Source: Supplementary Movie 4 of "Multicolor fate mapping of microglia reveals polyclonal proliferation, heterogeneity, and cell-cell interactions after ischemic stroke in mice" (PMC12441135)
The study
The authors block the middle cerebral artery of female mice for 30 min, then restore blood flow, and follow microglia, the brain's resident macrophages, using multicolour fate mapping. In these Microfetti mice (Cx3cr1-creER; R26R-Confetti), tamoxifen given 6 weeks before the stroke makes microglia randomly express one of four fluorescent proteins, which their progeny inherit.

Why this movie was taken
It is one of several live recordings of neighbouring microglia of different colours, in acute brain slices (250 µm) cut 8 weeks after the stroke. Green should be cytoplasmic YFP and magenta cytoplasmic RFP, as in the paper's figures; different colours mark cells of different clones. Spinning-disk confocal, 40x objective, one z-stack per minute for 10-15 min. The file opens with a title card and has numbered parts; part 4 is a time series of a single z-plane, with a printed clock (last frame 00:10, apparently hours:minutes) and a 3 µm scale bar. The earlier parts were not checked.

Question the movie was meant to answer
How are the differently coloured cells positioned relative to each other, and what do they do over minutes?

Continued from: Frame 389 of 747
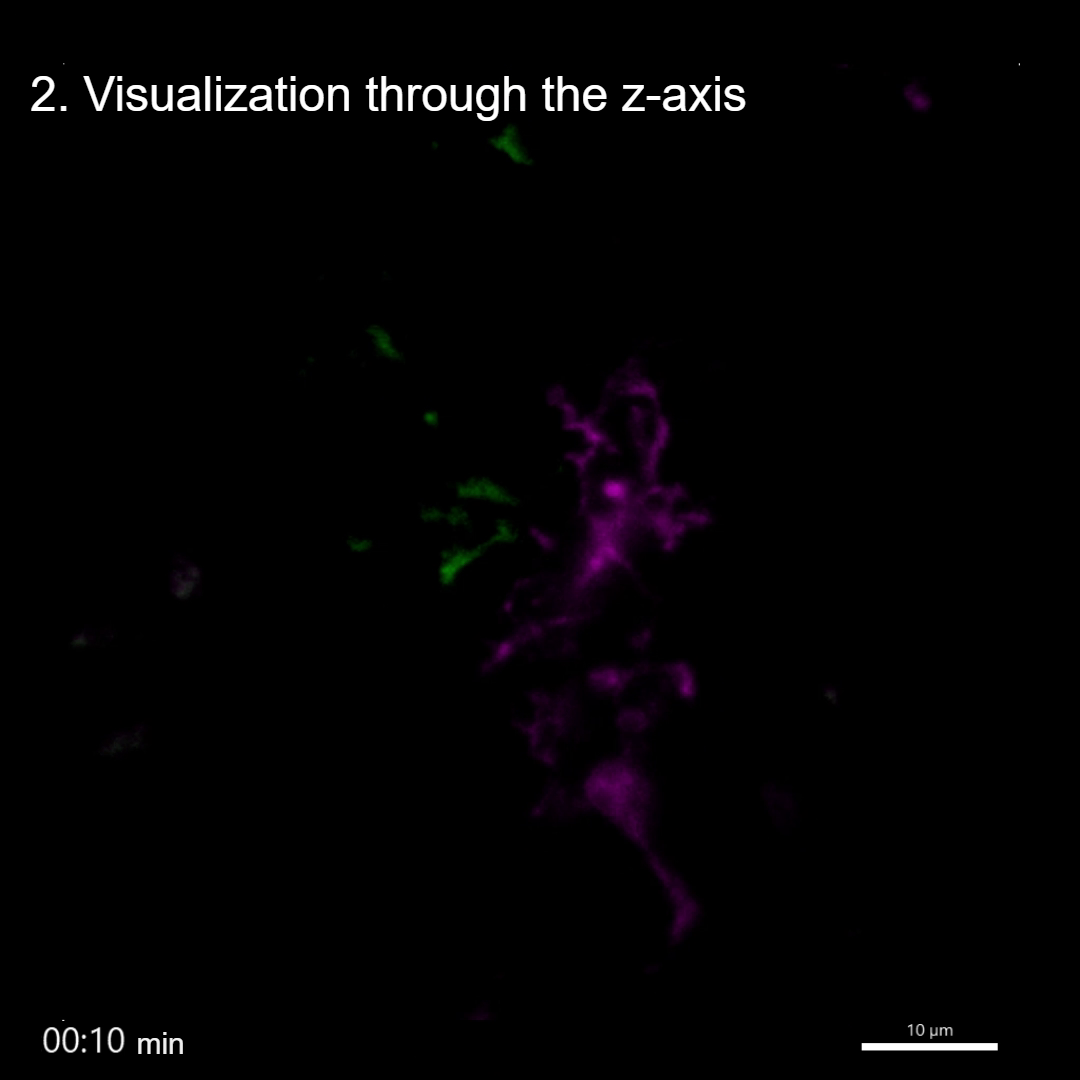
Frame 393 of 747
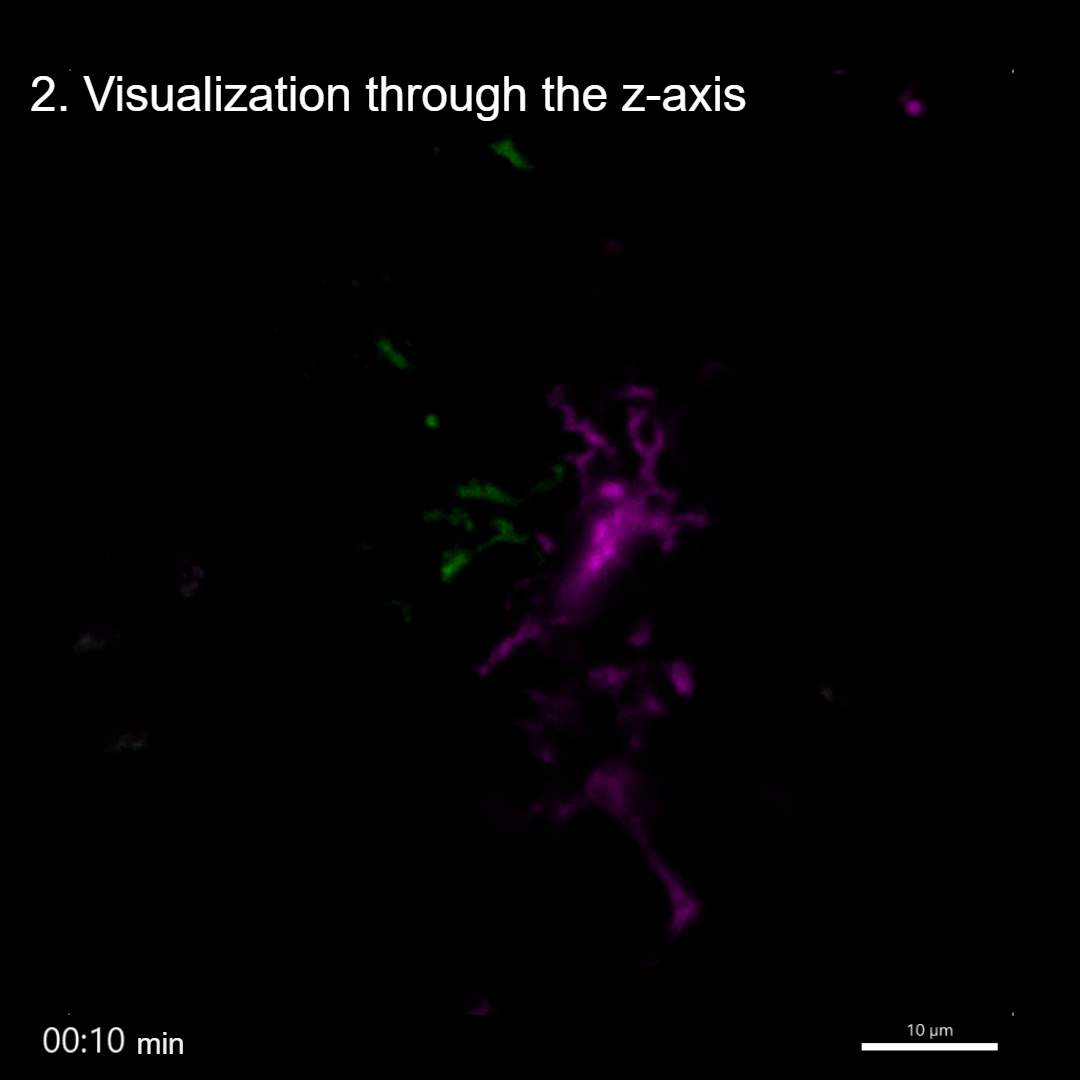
The first RFP microglia's cell body now comes into the section. The clock still reads 10 min, so the sweep is simply climbing back toward the level of clone contact. The two limbs seen just below have merged into, or given way to, a solid oblique soma about 10 µm long and 3-4 µm wide, the elongated shape it had in the time series. What I called its near-side limb was therefore probably the soma's own lower edge. Its smooth flank faces the unlabelled space, whose remaining walls are breaking into fragments, as expected near the roof of the enclosure. The second RFP soma keeps fading.

The YFP cell's processes reach further toward RFP here: one has gained a thin extension ending about 0.5 µm from an RFP twig, and another tip lies equally close to an isolated RFP fragment. The clones' fine processes thus nearly interlock before any YFP soma appears. Gaps this small are close to the optical resolution, so touching is neither shown nor excluded.

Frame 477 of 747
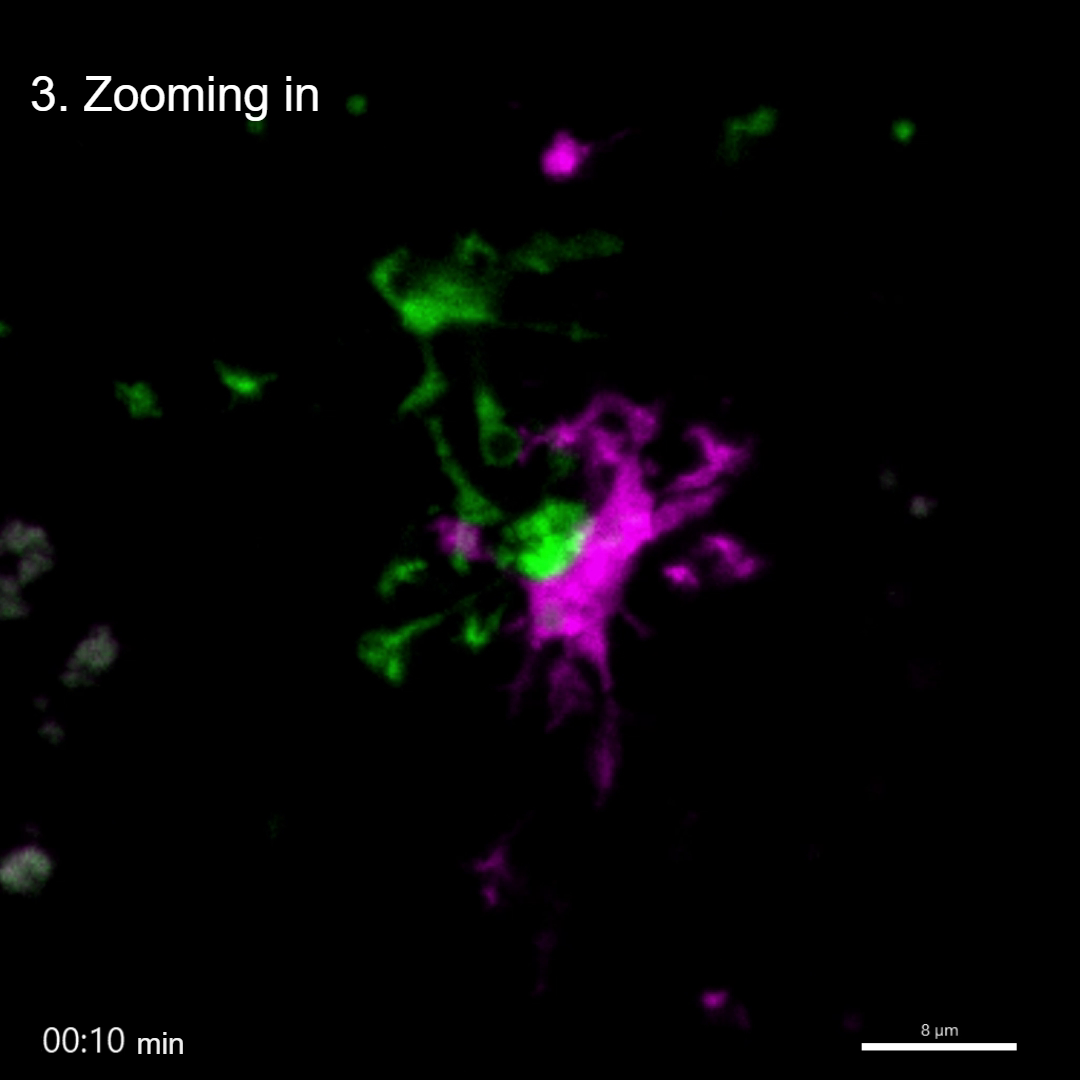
The two clones' cell bodies meet again as the sweep climbs, with the clock still at 10 min. The RFP soma fills out first; a YFP sliver appears beside its flank and broadens until, in the section now held and enlarged, a YFP body 4-5 µm across presses on the RFP soma along about 4 µm. The RFP flank is nearly straight, perhaps slightly hollowed, and does not enclose it. The pale band persists within this one section, so it is probably blur across two closely apposed surfaces.

The YFP body is small for a nucleated microglial soma. A YFP strand leads from the larger YFP cell almost to it, so it could be a lobe of that cell, weakening my earlier "small YFP cell".

Processes now appear to touch too: another YFP branch ends in a hollow bulb about 2 µm wide, possibly a phagocytic cup, which an RFP twig reaches. The RFP cell's long process, traced from below, ends in a knob about 16 µm away, beyond the larger YFP cell, so the clones' territories overlap.

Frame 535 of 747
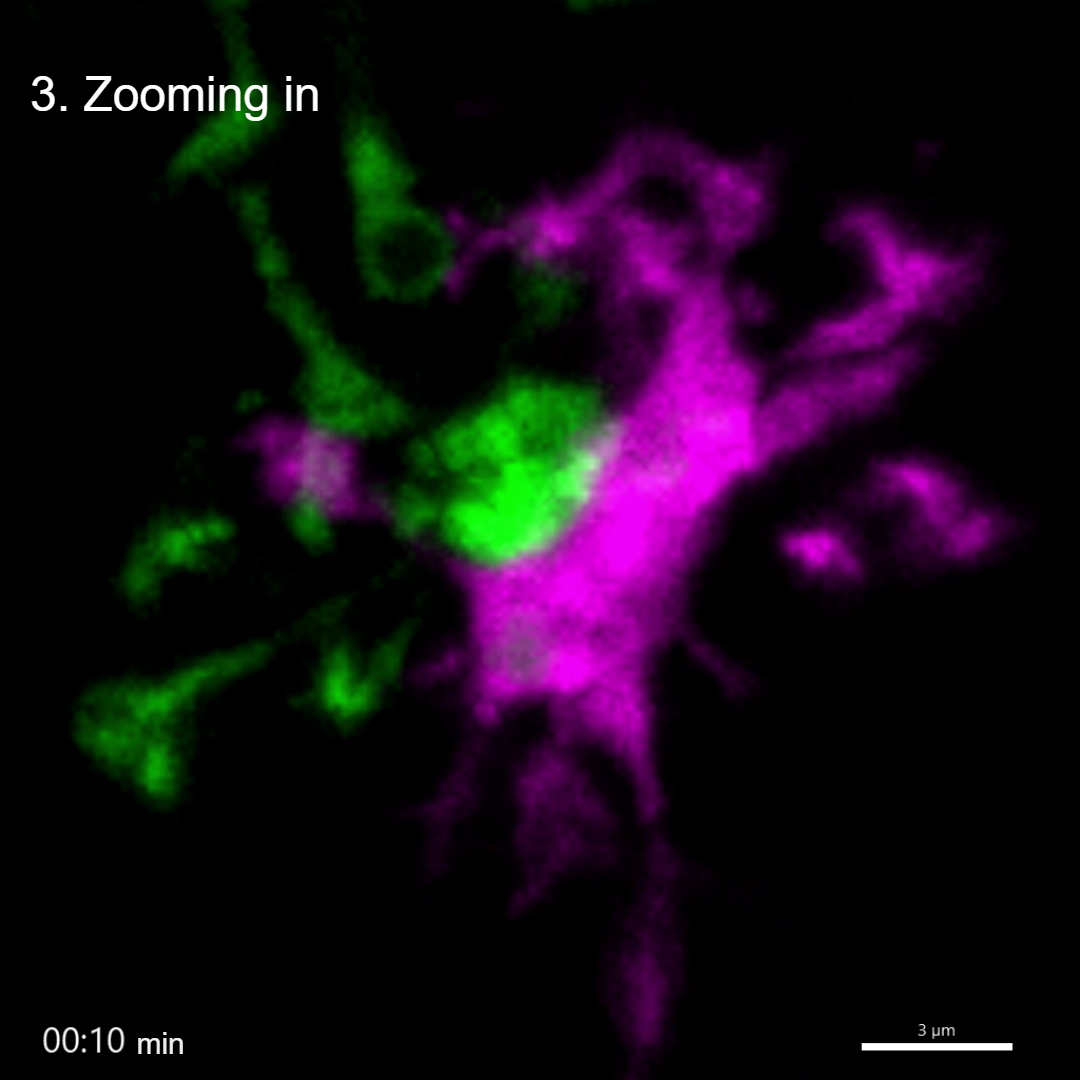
The two microglia did not change over this interval: the clock stays at 10 min and one section is simply enlarged, but their fit is easier to judge. The YFP body, about 4 µm across, sits in a shallow hollow of the RFP flank along roughly 4 µm, so "flat" is only approximate, yet RFP cytoplasm does not close around it. The pale band along the contact is only about 0.5-0.8 µm thick, as blur between two adjoining cytoplasms would give, and shows no obvious cytoplasmic exchange.

An RFP fragment with a pale core lies on the opposite side of the YFP body and probably belongs to a process passing above or below it. The YFP strand's widened foot stops just short of the body, so the lobe idea stays open. The YFP bulb is a closed ring whose lumen, about 1 µm, holds no RFP: it could be a vacuole or phagosome, but not visible uptake of the RFP twig at its rim. A pale 1 µm spot inside the RFP soma fits lipofuscin better than engulfed YFP.

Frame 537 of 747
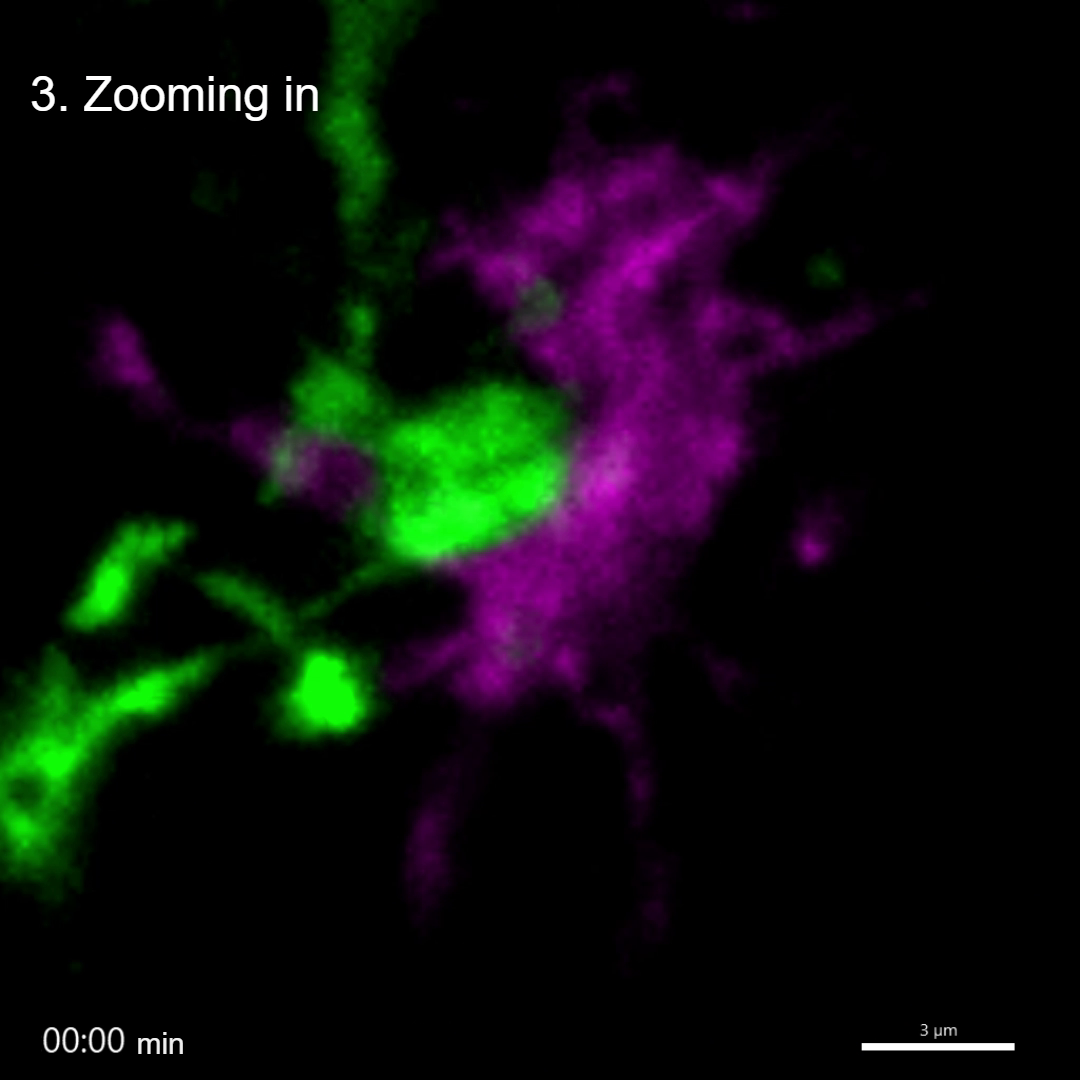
The two clones were already in contact when recording began: the clock has jumped back to 00:00, so this is the state ten minutes before the previous view. The YFP body, about 4 µm long and 3 µm across, borders the RFP flank along several micrometres, neither enclosing the other. A pale spot low in the RFP soma sits at almost the same place at both times, fitting lipofuscin and showing that this end of the soma hardly moved. The YFP edge lay about 0.7 µm farther from the upper RFP flank, so it may have bulged inward later, though a small depth difference could look similar, and the RFP soma is also dimmer here.

A second pale patch lies inside the RFP cytoplasm, just behind the border. It probably corresponds to an inclusion within the later RFP soma, not to the pale band, which is faint or absent along the border here.

A YFP foot sits against the body at its far side. A bead leads from it toward the blunt end of the larger YFP cell's branch, but a dim stretch breaks the chain, and the long strand seen ten minutes later is not in this plane. A link to the larger cell is therefore possible but not shown. The hollow YFP bulb is also absent: it may have formed later or entered the section.

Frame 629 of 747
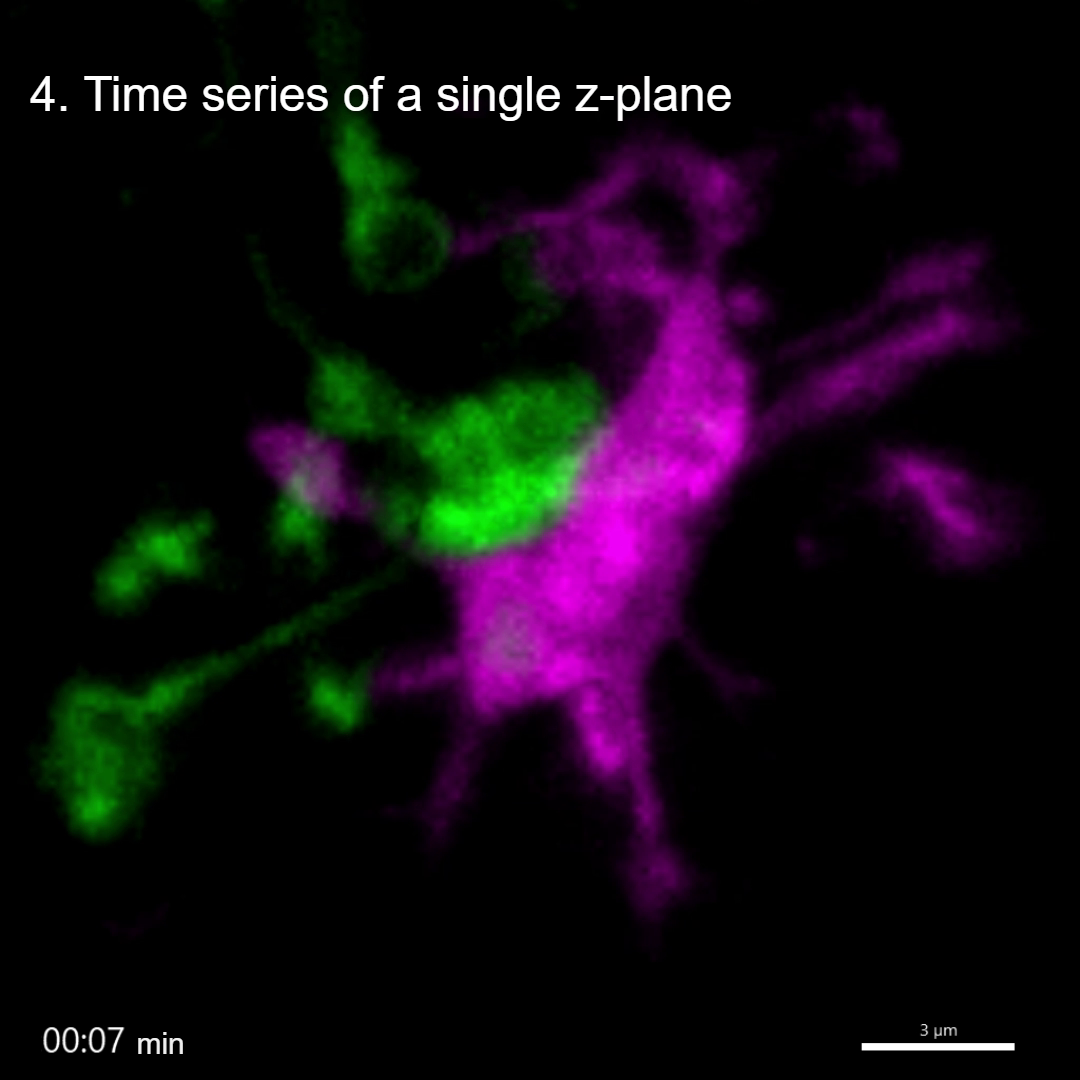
The two clones keep their cell bodies pressed together for seven minutes while their processes keep remodelling, now seen within one plane. The YFP body borders the RFP flank along about 4-5 µm at every time point, with no progressive engulfment, and the authors' arrows mark two interaction points on this border. The finger that overlay the RFP soma at 7 min is missing from this plane, so it ran at another depth. Whether adhesion holds the bodies or crowding alone does is unknown.

Farther out, an RFP process from the soma's lower end lengthens until 4-5 min, then appears shorter with a swollen tip. Two parallel RFP branches strengthen on the flank away from the contact, and the upper mesh opens into an arch whose twig reaches the YFP bulb. The lower YFP branch loses its downward extension and rounds up. The bead that led from the YFP foot toward the larger cell's branch is gone by 1 min, and a new faint thread rises from the foot by 7 min.

The bulb is already a ring at 1 min, when the RFP soma also sharpens, and hardly changes afterwards. It probably entered focus then, and suits a lasting vacuole better than a closing phagocytic cup. A pale band now lines the contact, separate from the round inclusion inside the RFP soma.

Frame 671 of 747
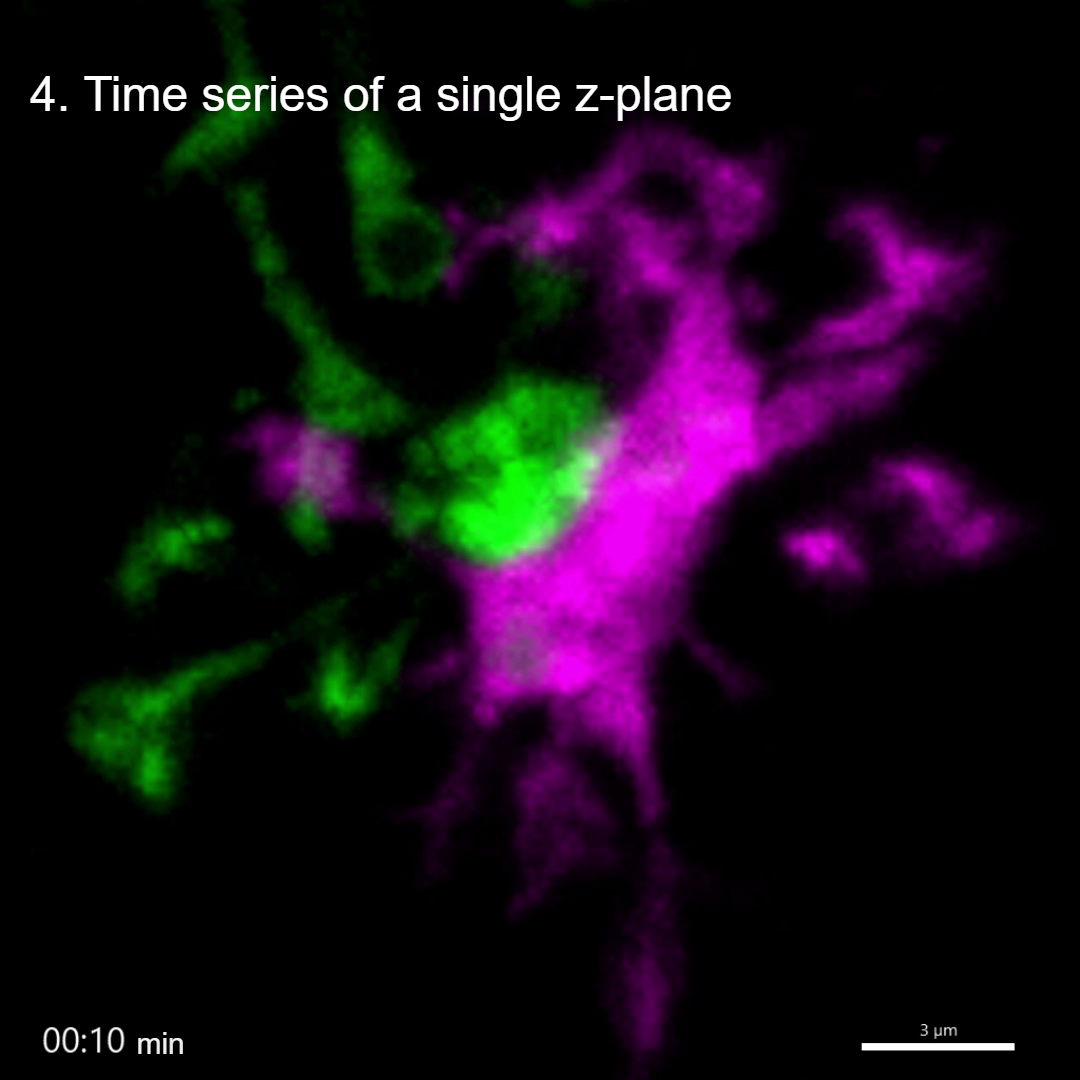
The two clones' cell bodies keep their contact to 10 min while the processes around it reorganise. The border stays 4-5 µm long and neither cell engulfs the other. It shifts about 0.3 µm toward the RFP interior, and inclusions inside the RFP soma shift by a similar amount, so the bodies move together; tissue or focus drift could do the same. The pale contact band brightens largely along with both labels as focus recovers, so it does not show cytoplasmic exchange. The YFP finger, longest at 8 min in the whole stack, again misses this plane.

The RFP cell's lower process re-extends about 3 µm in three minutes, mostly in the last one, and thins behind a swollen tip; some of that may be entry into the plane. Beside it a fragment grows into a faint loop, then a veil-like sheet. On the far flank one branch forks while its neighbour shortens.

The RFP twig now bends along the rim of the YFP bulb, whose ring persists, so the clones probably touch there without visible uptake. From the YFP foot the faint thread lengthens, gains a knob at 9 min, and by 10 min nearly meets a process descending from the larger YFP cell. At the same time the gap between foot and body deepens. The foot therefore looks less like a fixed bridge, and the idea that the body is a lobe of the larger cell weakens.

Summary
Microglia survey brain tissue with actin-driven processes and normally keep their cell bodies apart. Here, 8 weeks after stroke, a compact YFP body already lay against an elongated RFP soma at 0 min and was still there at 10 min. In a single plane their border stayed 4-5 µm long, with no sliding, separation or progressive wrapping. The contact was not idle: in the whole-stack view the YFP body sent a thin finger 2-3 µm over the RFP soma at 4 min and again at 7-8 min, and withdrew it each time. Over the same minutes other processes kept remodelling: the YFP arm re-extended and forked, and an RFP process re-extended about 3 µm between 7 and 10 min. Both labels and the autofluorescent spots dimmed to 5-6 min and partly recovered, so focus drifted and some apparent growth may be entry into the imaged depth.

The depth sweep at 10 min showed the two bodies side by side in several successive sections, with the RFP soma continuing deeper. The border and inclusions in the RFP soma shifted together by about 0.5 µm or less, no more than autofluorescent spots elsewhere, so joint movement cannot be told from drift. Whether adhesion or crowding keeps the bodies together is unknown. Their arrival was not recorded, so injury-driven migration remains an inference.

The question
The movie answers partly. The differently labelled cells are closely apposed along a shallowly curved, nearly flat face, while their processes interlock and probably touch at the YFP bulb. The contact persists for 10 min without visible engulfment. This differs from the authors' companion movie of entangled somata, where YFP cytoplasm surrounds an RFP body within one plane. The time series (frames 123-255) shows persistence and the YFP finger; the depth sections (frames 311 and 477) show true side-by-side position; the single plane (frames 537-671) shows the border most clearly.

The movie cannot show membrane contact, adhesion or signalling, because the label is cytoplasmic and the pale border is about as thick as optical blur. Nor does it confirm that the small YFP body is a nucleated soma, or how common such pairs are.

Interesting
First, the YFP finger extends and withdraws over the RFP soma from nearly the same place on the border within minutes (frames 177-255). It could be filopodial probing of a neighbour, or a process that happens to cross above it. I am confident it comes and goes, and unsure whether it touches. Membrane-targeted labels with faster, finer z-stacks would test this.

Second, RFP processes frame an unlabelled space about 6 by 8 µm (frames 317-393), with both RFP cells probably contributing. The ring is nearly closed in only about four sections, so it could be processes draped over a neuron, glial cell or capillary, or simply the gap between two arbors. My confidence in true wrapping is low. Staining for NeuN, GFAP, CD31 and nuclei, with membrane label, would decide.

Third, the YFP body is only about 4 µm across. Its foot is linked to the larger YFP cell at most by a broken chain of beads at 0 min, and from 7 to 10 min a new strand lengthens between the foot and that cell while the foot parts from the body. It could be a lobe, making this a lobe-soma contact, or a small soma cut off-centre. A nuclear dye with expansion or electron microscopy would decide.

Fourth, a YFP bulb with a dark lumen persists from 1 to 10 min while an RFP twig bends along its rim. It may be a vacuole or phagosome; uptake is not visible. Confidence is moderate for a lasting compartment. Live LysoTracker with tracer uptake, then LAMP1 and CD68 staining, would test it.

